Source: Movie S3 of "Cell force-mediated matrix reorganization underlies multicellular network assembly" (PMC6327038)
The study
The authors culture human umbilical vein endothelial cells on natural gels and on synthetic fibrous matrices, and ask how the physical properties of the surrounding matrix affect the behaviour of the cells as a group.

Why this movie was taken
It is the basic description of untreated cells on the soft, control version of the synthetic matrix. The matrix is a mat of non-aligned electrospun dextran methacrylate fibres, suspended over a microfabricated well, lightly crosslinked (0.01 mg/ml LAP photoinitiator; 1.5 kPa) and coated with the adhesive peptide RGD. Cells are seeded on top as single cells. Three panels show the same field: left, F-actin in the cells (cyan; live imaging used lifeAct-GFP); middle, rhodamine-labelled fibres (magenta); right, merge. Confocal time-lapse, with a printed clock running from 00:00 to 24:00 (hours:minutes), 145 frames, so about 10 min apart. Scale bar 100 µm.

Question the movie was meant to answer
What do the cells and the fibres each do over the day after seeding, and how, if at all, do the two relate in time and place?

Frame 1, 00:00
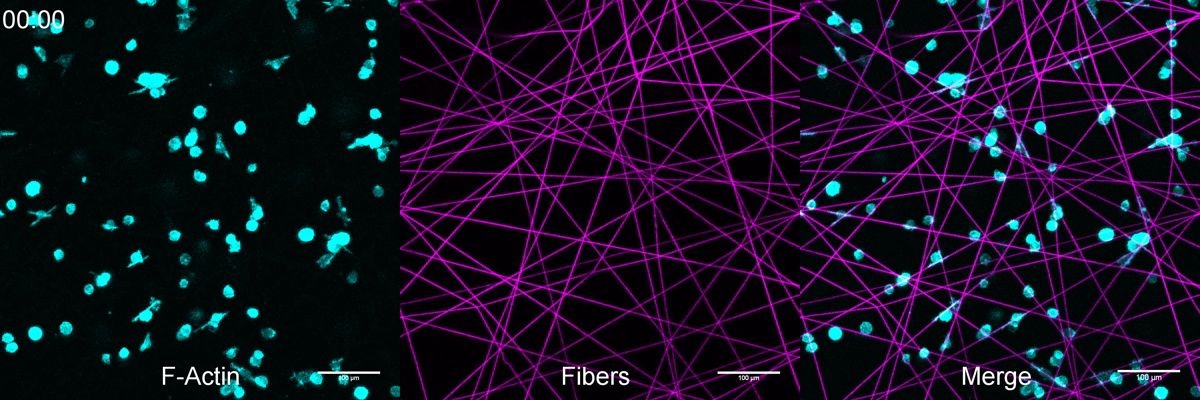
Human umbilical vein endothelial cells, which line vessels in the body, have just been seeded as single cells on a suspended mat of soft dextran fibres. The polymer itself offers little for cells to hold, so the RGD coating supplies ligand for their integrins. In other systems, bound integrins couple to actin, protrusions extend along the ligand-bearing fibre, and myosin II pulls on it. Because this mat is lightly crosslinked and hangs over a well, such pulling could bend or gather fibres, and a displaced fibre could carry force to a distant cell. The movie tests whether that happens, and whether it precedes, accompanies or follows any assembly of cells into groups.

At the start the cells are in early attachment. Most are still round, about 20 µm across, and scattered singly or in twos and threes, with a few larger clumps that probably settled together. A minority have begun to spread, sending out thin, actin-containing spikes that in the merge appear to follow fibres, as expected if fibres are the only adhesive track across the gaps. The fibres run straight in many directions, with no local gathering around cells, so traction has not visibly deformed the network. This is the reference state for later remodelling.

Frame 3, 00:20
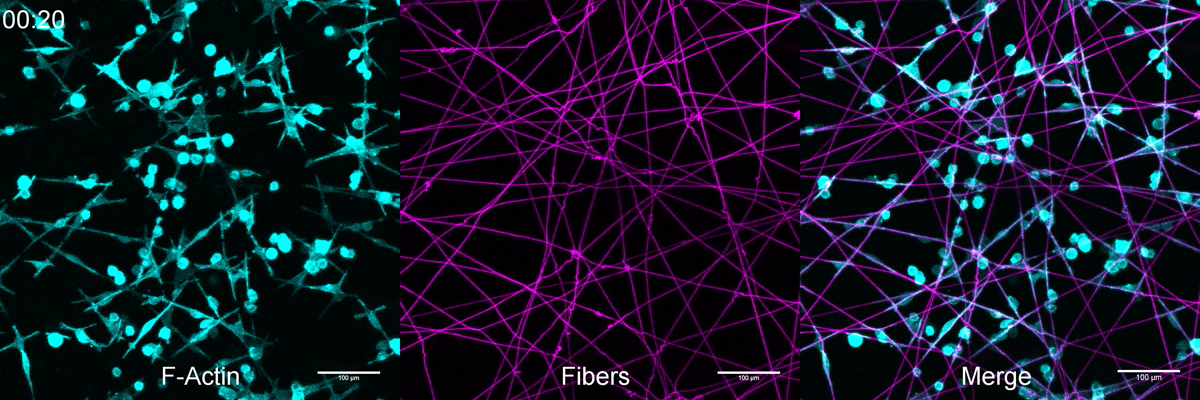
The endothelial cells have moved from attachment to spreading and have already begun to pull on the matrix. Many are now spindles or many-armed stars whose straight, actin-rich processes overlie fibres, so the fibre layout is setting cell shape. Rounded cells remain, and more cells are in view, probably late arrivals still settling, so spreading is not synchronous.

The fibres respond almost at once. A few kinks appear by 00:10, and by 00:20 several once-straight fibres are crimped or drawn into small knots, including one beneath a star-shaped cell cluster in the upper right. Many kinks lie under or beside spread cells, while much of the network stays straight. That pattern suggests actomyosin traction is reeling in fibre and buckling it locally; general slackening of the mat would fit less well.

Fibre deformation therefore starts within minutes of spreading, before any extended multicellular network. Some cells touch, but chance landing and shared fibres could explain that.

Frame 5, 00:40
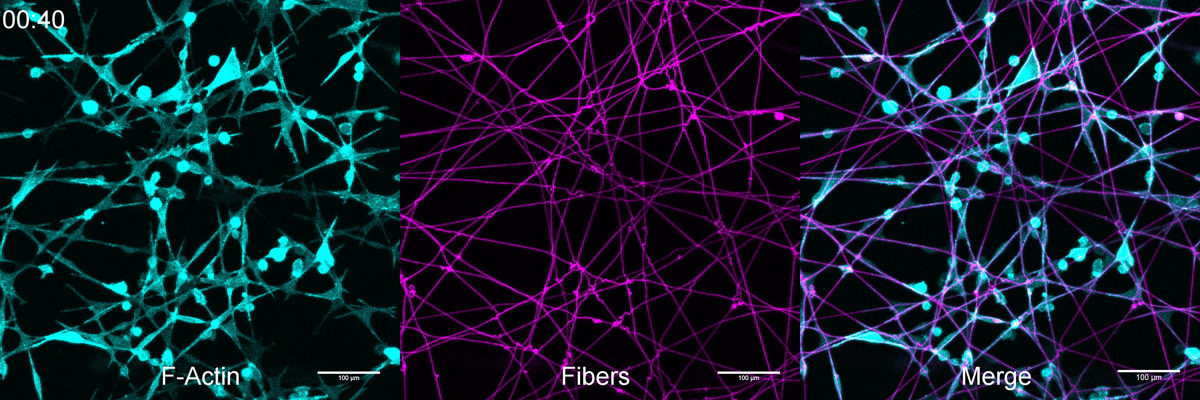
The endothelial cells are completing their spreading and starting to join up, while traction on the matrix intensifies. Many rounded cells have flattened, which supports the idea that they were late settlers. In the centre, a string of beads has become a continuous column of elongated cells along a fibre. Spread cells now stretch thin sheets between neighbouring fibres, and their smooth, inward-curving edges are what a contractile cortex makes when it is anchored only at fibres.

The fibres crimp further. New knots and wavy stretches appear, many by 00:30, mostly under or beside spread cells, as expected if myosin II is gathering slack fibre. Long straight spans persist, so remodelling is still local.

In the crowded centre and lower part, cell arms now meet in chains and loops around open gaps. Contact and fibre recruitment therefore advance together here, after the first kinks. Pulling may draw neighbours closer, but spreading along shared fibres could alone produce these contacts, and lifeAct cannot show whether junctions have formed.

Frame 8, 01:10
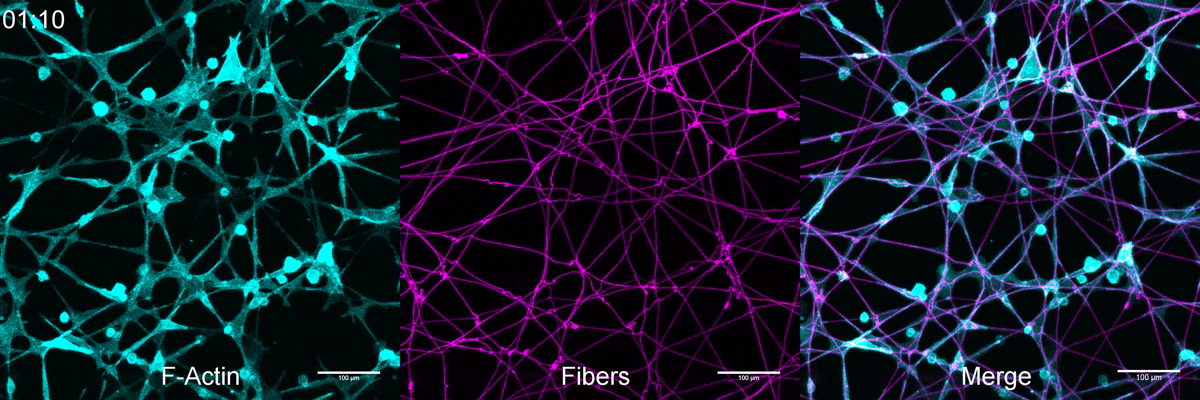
The endothelial cells are shifting from spreading to collective contraction, and the fibres are reorganising with them. On the right, a star-shaped cell draws into a compact, actin-bright body, mostly in the last ten minutes, and shifts some 25 µm as a dense fibre node forms beneath it. This is what myosin II would do if it reeled in fibres along several arms at once.

In the crowded lower centre, several earlier crimps smooth out while fibres bow into arcs around rounded gaps. Cells probably take up the slack and bundle fibres under tension, so crimping there looks like a transitional stage. Fresh waviness elsewhere shows that recruitment is still spreading.

Connection advances in parallel: by 01:00 a thin actin strand joins an isolated clump to the lower-centre cells, and it persists, making a chain toward the right-hand cluster. The strand lies along fibre, so the matrix probably guided it. Several round cells still have not spread, and long straight fibres remain where cells are sparse, which supports local traction over general slackening.

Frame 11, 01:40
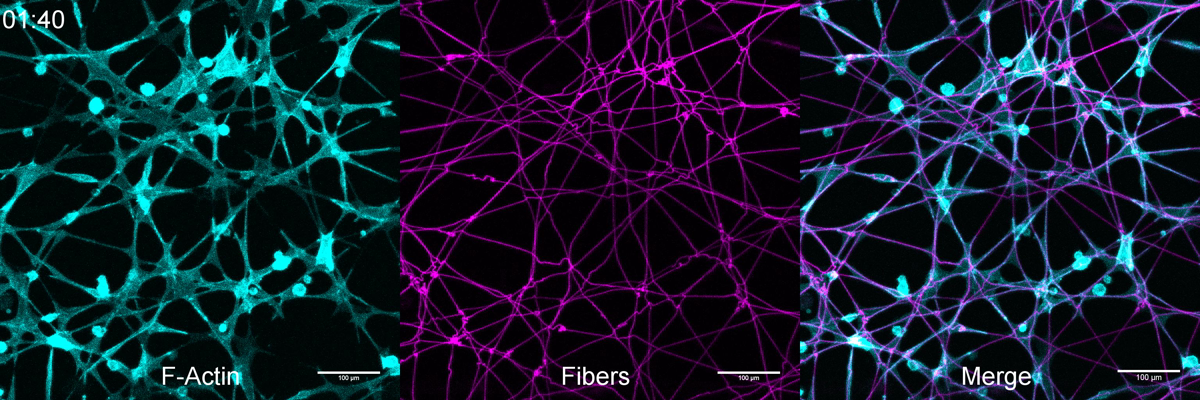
The endothelial cells keep recruiting the last round cells into the network, and contraction continues to redraw the matrix. Near the centre, one round cell puts out a blunt protrusion by 01:20 and lies as a flattened, actin-bright spindle across fibres by 01:40. A second, to its left, elongates more slowly. These late cells take twenty to thirty minutes to spread once they begin, whereas many of the first to spread were spindles by 00:10–00:20. Spreading probably starts when integrins engage enough RGD on a fibre. Other round cells remain unspread.

Fibres above the centre converge on a shared crossing, while upper-right strands become bent and wavy and neighbouring gaps grow rounder, consistent with uneven pulling from several cells.

Remodelling is not simply one-way: the compact star-shaped cell on the right becomes broader and less bright, and the fibre node beneath it loosens. Either its contraction eased or neighbours pulled the fibres back; traction alone cannot be read from these images. The actin-rich bridge in the lower centre persists, so at least some connections outlast these local shifts.

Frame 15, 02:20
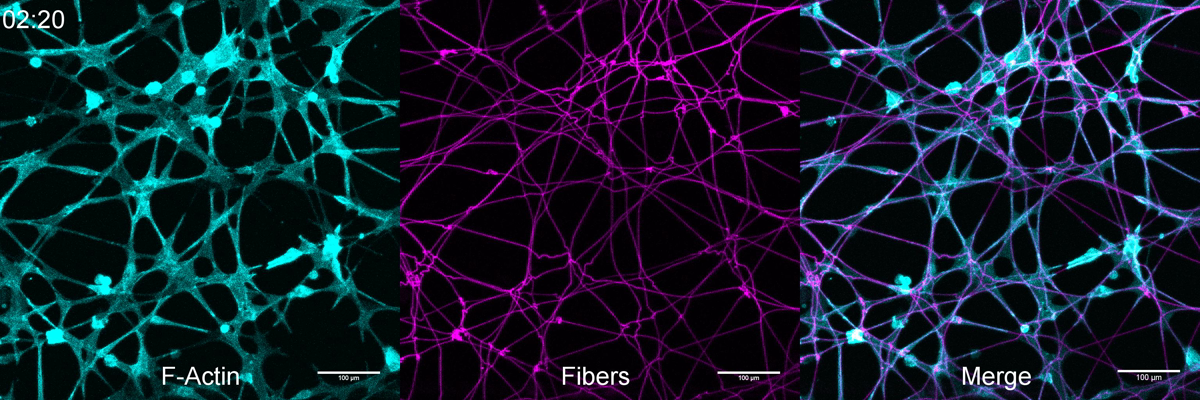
The endothelial cells are consolidating thin, separate arms into a smoother network that carries tension around open gaps. Near the centre, a small cell withdraws its short spikes into the horizontal strand by about 02:10, and the gaps above and below gain smooth, inward-curving rims. Contractile actin cables probably shape these rims between fibre anchors, since force balance favours arcs over ragged edges.

Late recruitment continues on the right. A second star-shaped cell, brighter and lower than the one that contracted at 01:10, sits beside a rounded clump that elongates slowly, then between 02:10 and 02:20 stretches to about 70 µm with a pointed end. This second star puts out several short arms, so the two neighbours protrude together. Other round cells, many perched on spread cells, stay round throughout, perhaps because they lack access to RGD fibres.

The fibres change less than the cells now: they shift by about 3 µm in ten minutes, against 5–11 µm in the first 40 minutes. Upper-right bends and lower-centre kinks persist, and straight fibres still cross cell-free gaps. Cell rearrangement thus proceeds partly on fibres already remodelled, without needing equally large new deformation.

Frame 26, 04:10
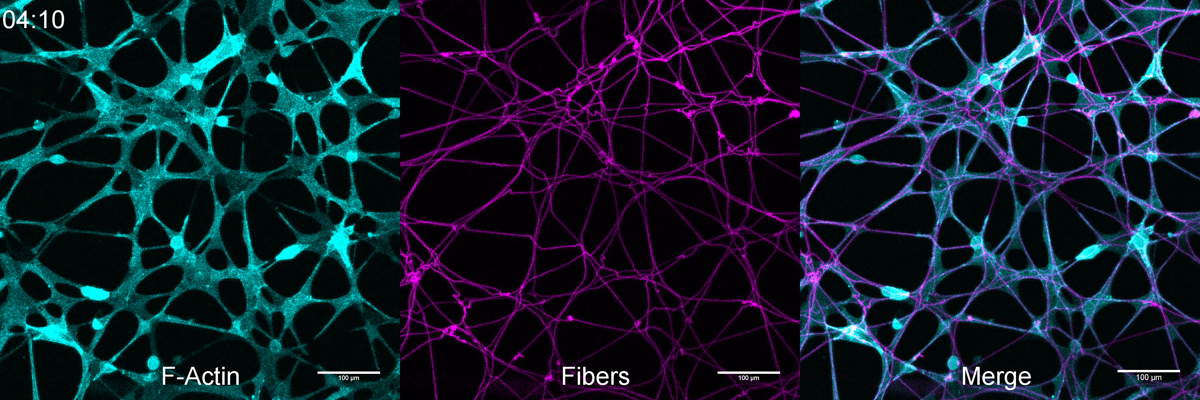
The endothelial cells concentrate matrix recruitment beneath a dense multicellular patch. In the upper centre, cells form a broad, actin-rich sheet, and the fibres beneath it, already looped at 02:20, go on shortening into zigzags; by 04:10 the core of the patch holds roughly a sixth more of the field's fibre signal than at 02:20. Crowding and gathering thus build together here, and the shared pull of several cells may feed both. Across the field, fibres move only about 2 µm in ten minutes, so the lull in widespread deformation continues and recruitment has become local.

Around the central gaps, cells and fibres round into matching arcs, which suggests that tensed cell rims carry fibres sideways. The network also keeps probing: a dim process grows down across one gap, reaches the opposite strand by about 03:30 and persists.

Individual cells still switch state. The spindle beside the right-hand star-shaped cell stretches to roughly 120 µm, then shortens to about half between 03:50 and 04:10, probably after losing an anchor. Meanwhile a bright lower-left clump spreads after 03:30, and the knot beneath it opens out.

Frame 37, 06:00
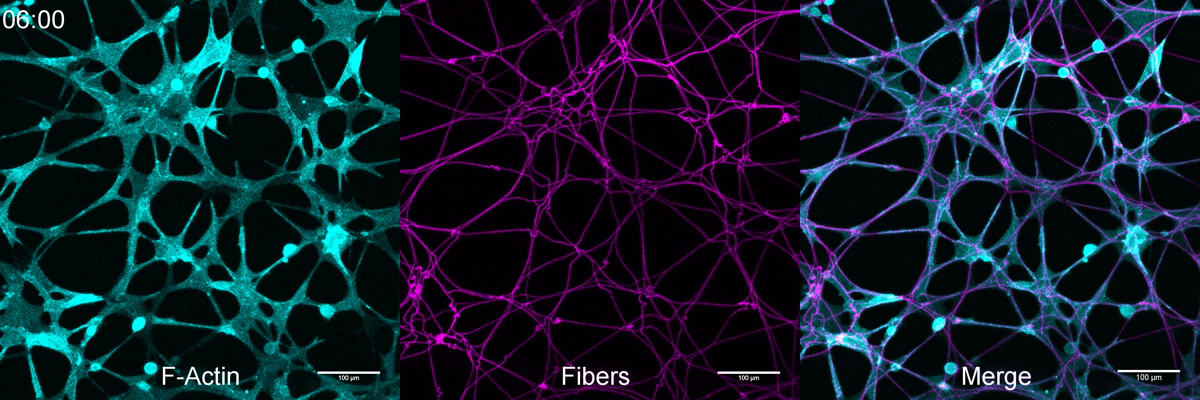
The endothelial cells are merging into broader patches, so the cell mesh becomes coarser while the fibres crossing its gaps stay in place. Openings in the actin network fall from about 80 at 04:10 to about 66 by 06:00. In the upper-centre patch, actin-rich sheets fill small holes over fibres that gather further into loops. At the left edge a second fibre cluster also gains fibre as neighbouring cells, including the clump that was still bright at 04:10, flatten and join up. Grouping and gathering thus again coincide, in a new place.

Beside the upper-centre patch, a round cell flattens from about 05:00 and points a short process along a fibre that crosses the large gap. The dim process that had spanned this gap since 03:30 thins, breaks by about 05:20 and shrinks to a stub on the lower strand by 06:00. The fibre it had followed remains, nearly straight and almost bare of actin. The cell therefore let go of its track without breaking it, probably because tension in the rims drew its cytoplasm back.

The spindle by the right-hand star-shaped cell stretches again at 04:30, then rounds abruptly between 04:50 and 05:00 and stays compact. Its repeated failure to hold an extension suggests weak anchorage, even as the surrounding network persists.

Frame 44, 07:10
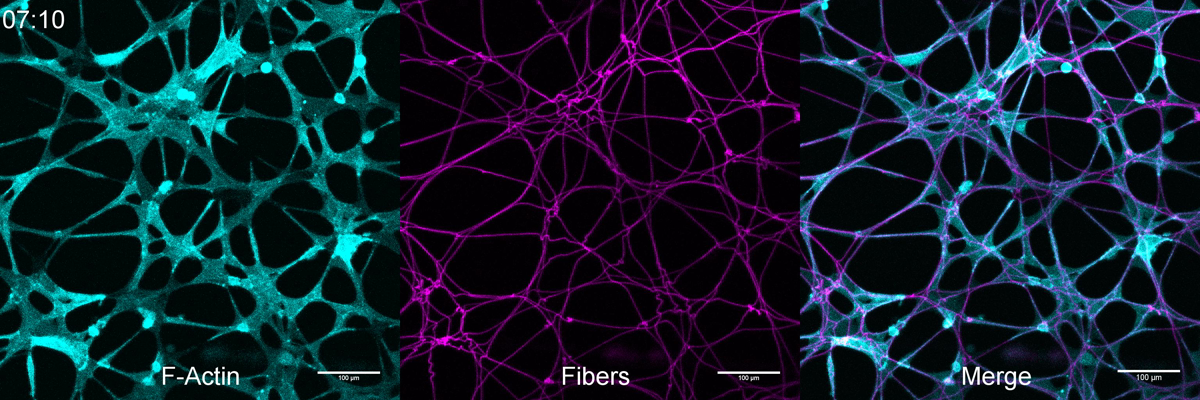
The endothelial cells keep changing membership on a network whose fibres persist, and one cell probably divides in place. Toward the upper right, a sphere about 20 µm wide that stands on a strand at 06:10 becomes a waisted pair by 06:20 and two separate bodies by 06:30, the lower of which flattens onto the strand by 07:10. Rounding, cleavage and re-spreading fit mitosis, though no nuclear marker confirms it. A nearby spindle rounds up but does not yet split.

In the upper part of the large central gap, a thin sheet-like bridge narrows to a filament by about 06:40 and is gone by 07:10, so two openings in the cell layer merge under one smooth arc. The fibre beneath the bridge stays, and the crossing strand below it persists. Probably tension in the stronger rims pulls cytoplasm off the fibre, leaving it as a bare track.

At the left edge, the dense fibre cluster opens into a polygonal mesh, mostly by 06:50, and the upper-centre cluster also begins to loosen, while the cells above both remain spread and joined. Gathering is thus partly reversible. The rounded former spindle beside the right-hand star-shaped cell loses its bright body between 06:30 and 06:40, leaving a small spindle on the strand; it either flattened or largely detached.

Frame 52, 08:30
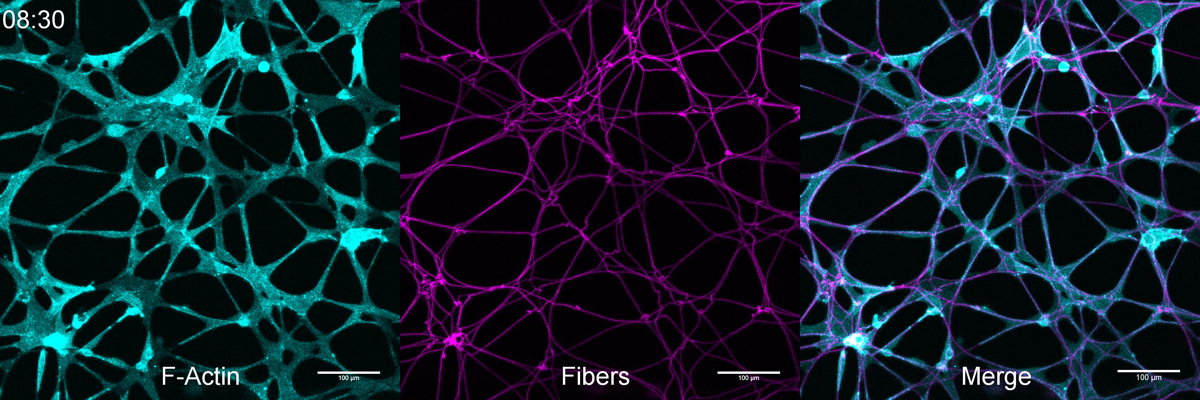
The endothelial cells again gather matrix by local contraction, this time in what looks like a single cell or tight clump. At the lower left, an actin-bright body that arched for about 90 µm shortens to under 60 µm between 07:40 and 07:50 and is a compact star about 45 µm long by 08:30. Within the same ten minutes the crimped mesh beneath it collapses into a dense node with straighter fibres radiating outward. Actomyosin probably reels in fibre from several arms at once, as in the right-hand star at 01:10; so fast a collapse could also include sudden release of a fibre holding the arch open.

The opposite happens under the upper-centre patch: its knotted fibres open into longer, straighter strands while the cells stay joined. Pull from neighbours probably takes up the slack.

Cells also divide or re-spread within the network. Toward the right, a round cell about 20 µm wide lengthens into a joined pair by 08:10 and flattens along its strand, probably two daughters. Near the top, a cell shortens to an oval by 08:00 and re-spreads along its strand by 08:30 without a clear split. In the lower centre, a round clump draws out along a fibre by 08:20. The main gap rims hold throughout.

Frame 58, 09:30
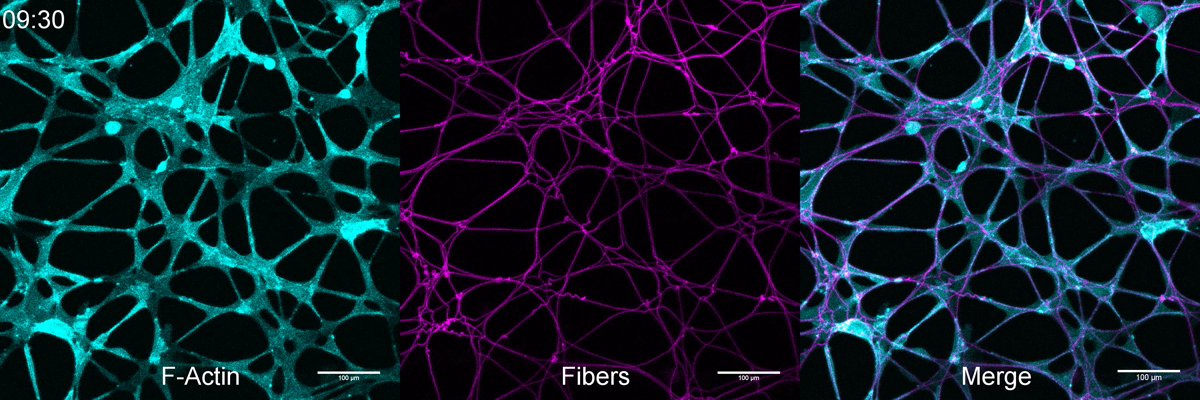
The endothelial cells relax one of their strongest contractions, and the matrix opens with it. At the lower left, the compact actin-bright star begins to widen by 08:50 and is a smooth arch by about 09:00, growing from roughly 45 to 80 µm by 09:30. Over the same minutes the dense fibre node beneath it loosens into a polygonal mesh. Either its myosin pull eased or neighbours pulled it wider; the curved lower edge suggests it remains under tension between fibre anchors.

Slack appears elsewhere as this happens: beside the lower-centre patch, a nearly straight strand kinks by 09:00 and stays wavy, and fibres beneath the patch crimp. Local recruitment, or tension redistributed from the opened node, could explain this.

Under the upper-centre patch, fibres continue to straighten into long, roughly parallel bundles while the cells stay joined. The main strands and gaps persist, so the multicellular network outlasts these contraction cycles.

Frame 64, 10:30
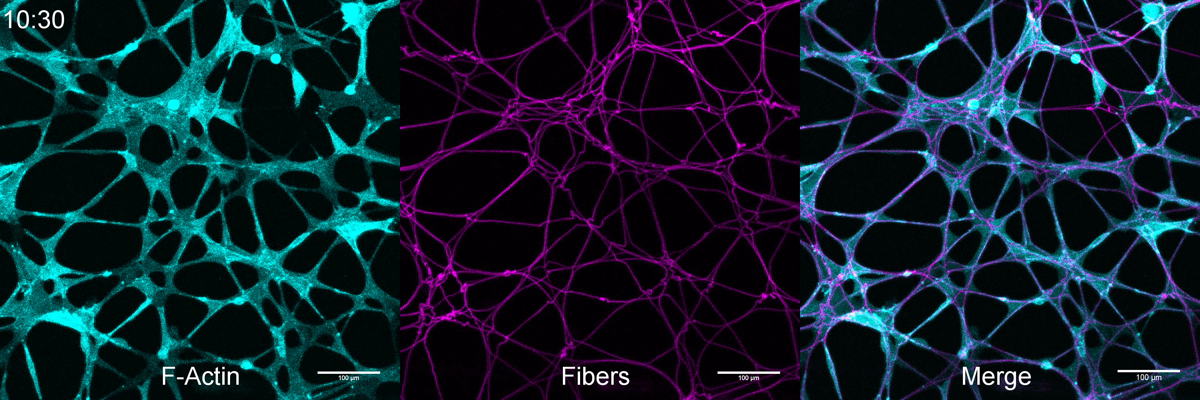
The endothelial cells divide and pull back within the network while its main strands keep pulling. At the left side of the upper-centre patch, a cell that is round at 09:30 becomes two joined bodies by 09:50 and has flattened into the sheet by 10:10, so this is probably a division. In the strand below the patch a smaller bright body rounds at 10:00 and is gone by 10:20, flattened or detached.

Near the upper right, a cell whose thin arms reached across a gap pulls back, mostly after 10:10. By 10:20 its lower end is a rounded stub, and by 10:30 it is a compact, actin-bright wedge beside an enlarged opening. Lost anchorage with recoil, or the start of mitotic rounding, could both do this. The fibres it had covered still span the opening. Toward the upper right fibres become gradually wavier over the hour, as expected if they lose tension.

Under the upper-centre patch, the fibres keep their long, fairly straight bundles. In the lower centre, a thin sheet opens a hole about 20 µm wide by 10:10, and its smooth rim persists, probably under contractile tension. The lower-left arch holds.

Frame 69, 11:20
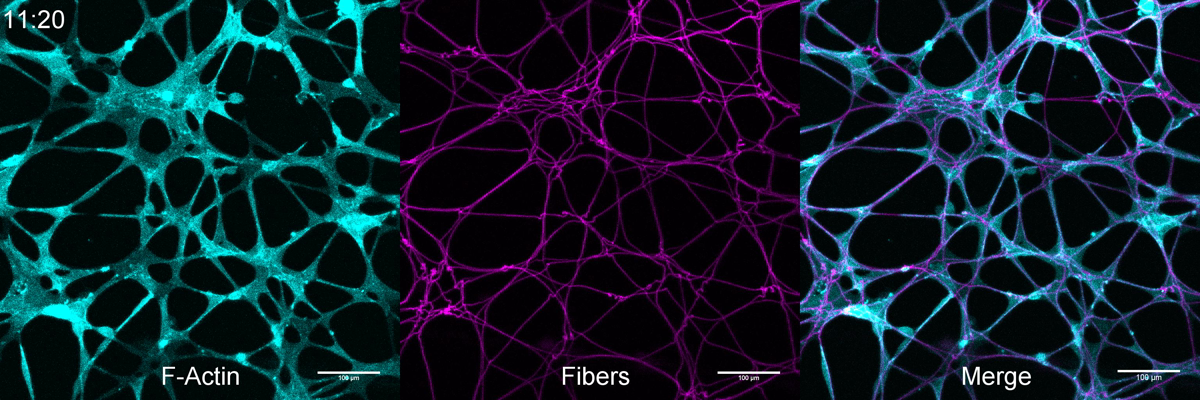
The endothelial cells keep turning over within a stable network, and the wedge beside the upper-right gap now looks more like a dividing cell than one that lost its anchor. It rounds into a compact, actin-bright body by 10:50, looks constricted at 11:00, then by 11:10 sends thin arms along its fibres and re-spreads by 11:20. Rounding, pinching and re-spreading within an hour fit mitosis, though without a nuclear marker I cannot confirm two daughters. A small cell below the central strand also rounds, looks two-lobed at 11:10 and then flattens.

In the gap, a kinked fibre junction keeps its shape while almost bare of actin. Matrix deformation can thus persist without a cell directly on it, probably held by tension from the rims or by fibres sticking together. The re-spreading cell reaches this junction by 11:10–11:20, and the junction then bends slightly, while another process starts up a crossing fibre from the strand below. Existing fibres are therefore probably guiding recolonisation. The main strands hold.

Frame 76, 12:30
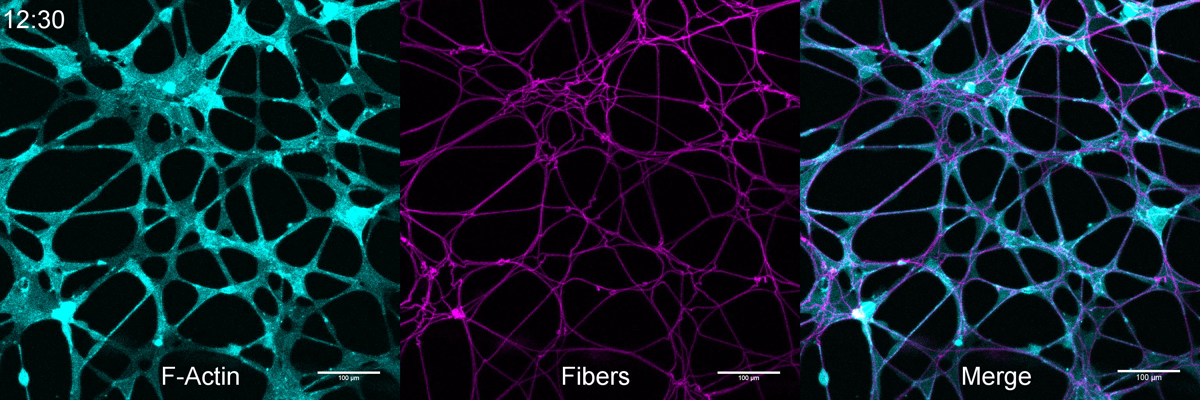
The endothelial cells are rebuilding the large gap toward the upper right, reversing the local coarsening by using fibres left spanning it as tracks. A round cell at the fibre crossing beside the upper-centre patch flattens between 11:30 and 11:40, while the opposite cell extends inward along the same horizontal fibre. By 12:00 actin covers that fibre, the vertical one crossing it and a diagonal toward the strand below, dividing the opening into smaller ones that persist. These fibres stay nearly straight, so connection here follows pre-existing guidance and needs no large new gathering, though whether junctions formed is unknown.

At the lower left, contraction returns: by 11:40 the arch shortens into a compact, actin-bright star, and the mesh beneath it again gathers into a dense node, both still present at 12:30. The repeat at the same site supports reversible, local actomyosin pull. Fibres under the upper-centre patch also become more looped by 12:30 while its cells stay joined.

